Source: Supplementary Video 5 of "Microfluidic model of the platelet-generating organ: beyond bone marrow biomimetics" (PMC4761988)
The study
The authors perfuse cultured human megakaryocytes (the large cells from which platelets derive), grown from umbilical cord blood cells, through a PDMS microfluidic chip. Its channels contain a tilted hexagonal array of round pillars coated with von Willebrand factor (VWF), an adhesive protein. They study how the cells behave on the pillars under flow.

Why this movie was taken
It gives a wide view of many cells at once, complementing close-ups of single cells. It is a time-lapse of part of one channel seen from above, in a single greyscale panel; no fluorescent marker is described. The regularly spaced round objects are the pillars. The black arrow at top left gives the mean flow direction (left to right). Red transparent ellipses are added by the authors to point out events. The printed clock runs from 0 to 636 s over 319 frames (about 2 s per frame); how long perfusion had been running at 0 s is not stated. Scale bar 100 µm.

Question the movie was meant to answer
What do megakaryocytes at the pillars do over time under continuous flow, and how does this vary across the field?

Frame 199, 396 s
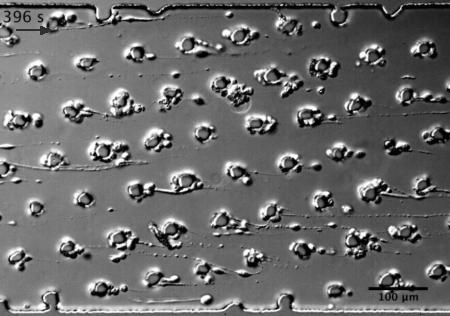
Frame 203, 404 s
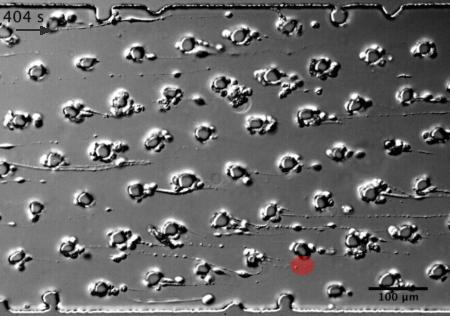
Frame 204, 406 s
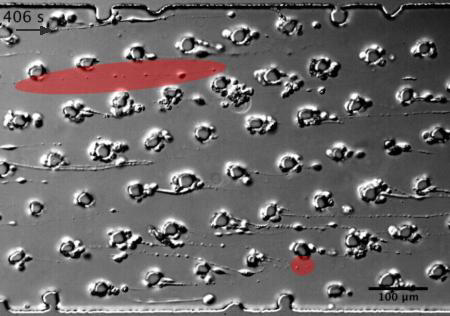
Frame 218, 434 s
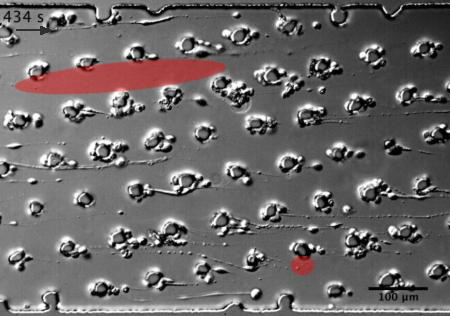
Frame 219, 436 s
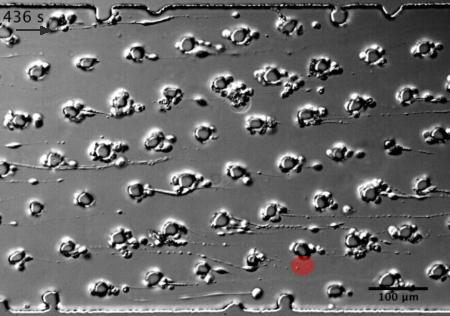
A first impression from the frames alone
Two distant processes failed or began to yield within seconds of a series of flow pulses. Seen, from the notes: beads on separate strands slipped back and recovered between 402 and 414 s. The long beaded strand was lost at 418-420 s, and the bulb-tipped process, after minutes of slow creep, began running at about 416 s. My earlier note called this failure local, but the two timings nearly coincide across the channel. Inference: cyclic unloading and reloading may fatigue or trigger release of processes already near failure, while others survive. With two events, coincidence remains possible.

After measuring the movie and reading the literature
Two releases near pulses that never stop
Two cell extensions did break or start to run within seconds of flow wobbles, but the wobbles run through the whole movie, one extension had already survived six of them and the other had been speeding up for three minutes, so the timing does not show that pulses caused it.

The test that would decide this, steady against pulsed flow, cannot be run on these movies, and one measurement came out against my reading: logged losses favour the forward phase of the flow sway (75 of 101 against 57.3 expected). What follows is limited by both.

Megakaryocytes held on pillars draw out into beaded strands that break under flow. The reader saw beads slip back and recover at 402-414 s, a strand lost soon after and a bulb-tipped process begin to run, and suggested that a pulse series triggered both.

The events are real. The strand's large bead recoils at 404, 410 and 414 s and the strand is gone between 418 and 420 s. The bulb goes from about 0.3 um/s to 2-4 um/s.

The series is not a distinct episode. A shared sway runs through both halves of the field and all four quarters of the movie, and 8 separate episodes are at least as strong. The strand survived 6 of its 9 measured back-slips, including the 2 largest; the bead's identity was checked by eye.

The bulb fails the finder's own test: its speed rose from about 220 s. A sharp extra step does begin at 406-412 s, so part of the coincidence stays. At that time the bulb leaves the wall near a bump and its trailing thread lets go, which offers a local reason, from one example.

Near-simultaneous distant losses are routine: 89 of 101 have one within 8 s, against 84.6 by chance. Losses follow neither stronger pulses nor larger recoils (p=0.65, 0.55). The phase bias is clear where new structure appears nearby (50 of 65, p=0.01), as stepping beads would give, and not significant in the other losses (25 of 36, p=0.18). That smaller set may be underpowered, so surges could still set the moment of a release already due.

Seen: sway, strand loss, bulb acceleration. Untested: the cause of either release and the source of the sway. The authors used a peristaltic pump and write that ruptures usually follow a brief acceleration; rhythmic pulsing from such pumps is documented elsewhere. Movies 2 and 3 showed no such line but are sampled more slowly.

Verdict: two ordinary events joined by a coincidence that this one movie does not support as cause. Faster imaging with a damped-flow control would settle the weaker version.

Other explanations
1. Forward surges set the moment of an already due release: about 30%. FOR: 75 of 101 losses have their first absent frame on the forward phase (57.3 expected, p=0.003); 36 of 45 long ones; the strand loss at frame 211 too. AGAINST: losses with no or little new structure nearby, the likelier true releases, give 25 of 36 against 20.4 (p=0.18), while the bias is clear in those with new structure nearby (50 of 65 against 36.9, p=0.01), as ordinary stepping on surges would give. With 36 events the first result may be underpowered. Appearances lean the same way (52 of 80 against 45.4, p=0.16). Signals were chosen after looking.
2. Fatigue from repeated pulses: about 5%. AGAINST: no link to pulse amplitude. Not tested: cumulative load per strand.
3. Local geometry set the bulb's final run: about 60%, compatible with the best explanation. FOR: it rises from the wall (y 299 to 292 px) near a bump and its trailing thread slides off; an object lodges at the next pillar at about frames 203-206. AGAINST: n=1, not separable from flow. Two small beads moved and vanished inside the authors' ellipse at frames 84-101 beside the tail; whether the bulb was severed from its cell then cannot be told.
4. Drift, focus or splice: under 3%.

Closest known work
Nearest: PMC4761988 (source, opened by keyword, figures 1-3 and supplement text): same events and acceleration before rupture; pulsation and synchrony not treated in the passages read. PMC9508572 (opened by keyword): undamped peristaltic pump gives rhythmic flow pulsing at cell level, removed by dampers; endothelial cells. PMC8540318 (opened by keyword): platelet production at micropillars under pressure-driven flow; no pulsation test in the passages read. PMC11183101 (abstract only): turbulent platelet bioreactors. Searches: checks. Left as new: nothing established; only the untested phase question.

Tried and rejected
First bulb tracker locked on the wall, replaced. Bead-tracker values after frame 210 are a lost target. First loss detector put events a frame early and its test crashed; revised, reversed in time, cleaned of ellipse edges, split by new structure nearby. It is automatic, was not checked event by event, and includes passing cells and stepping beads. A burst of losses around frames 280-287 (11 in 16 s, null 95% of 10) includes an ellipse change and a moving clump; not claimed. Kymographs of marked ruptures too obscured to time each one. My earlier statement that the ellipse at frames 84-101 marks the bulb's upstream link is weakened by a check. Bulb stepping follows the pulse phase at frames 110-200 (r=-0.66) but hardly at 200-224 (r=-0.13): its final run is not visibly pulse-locked.

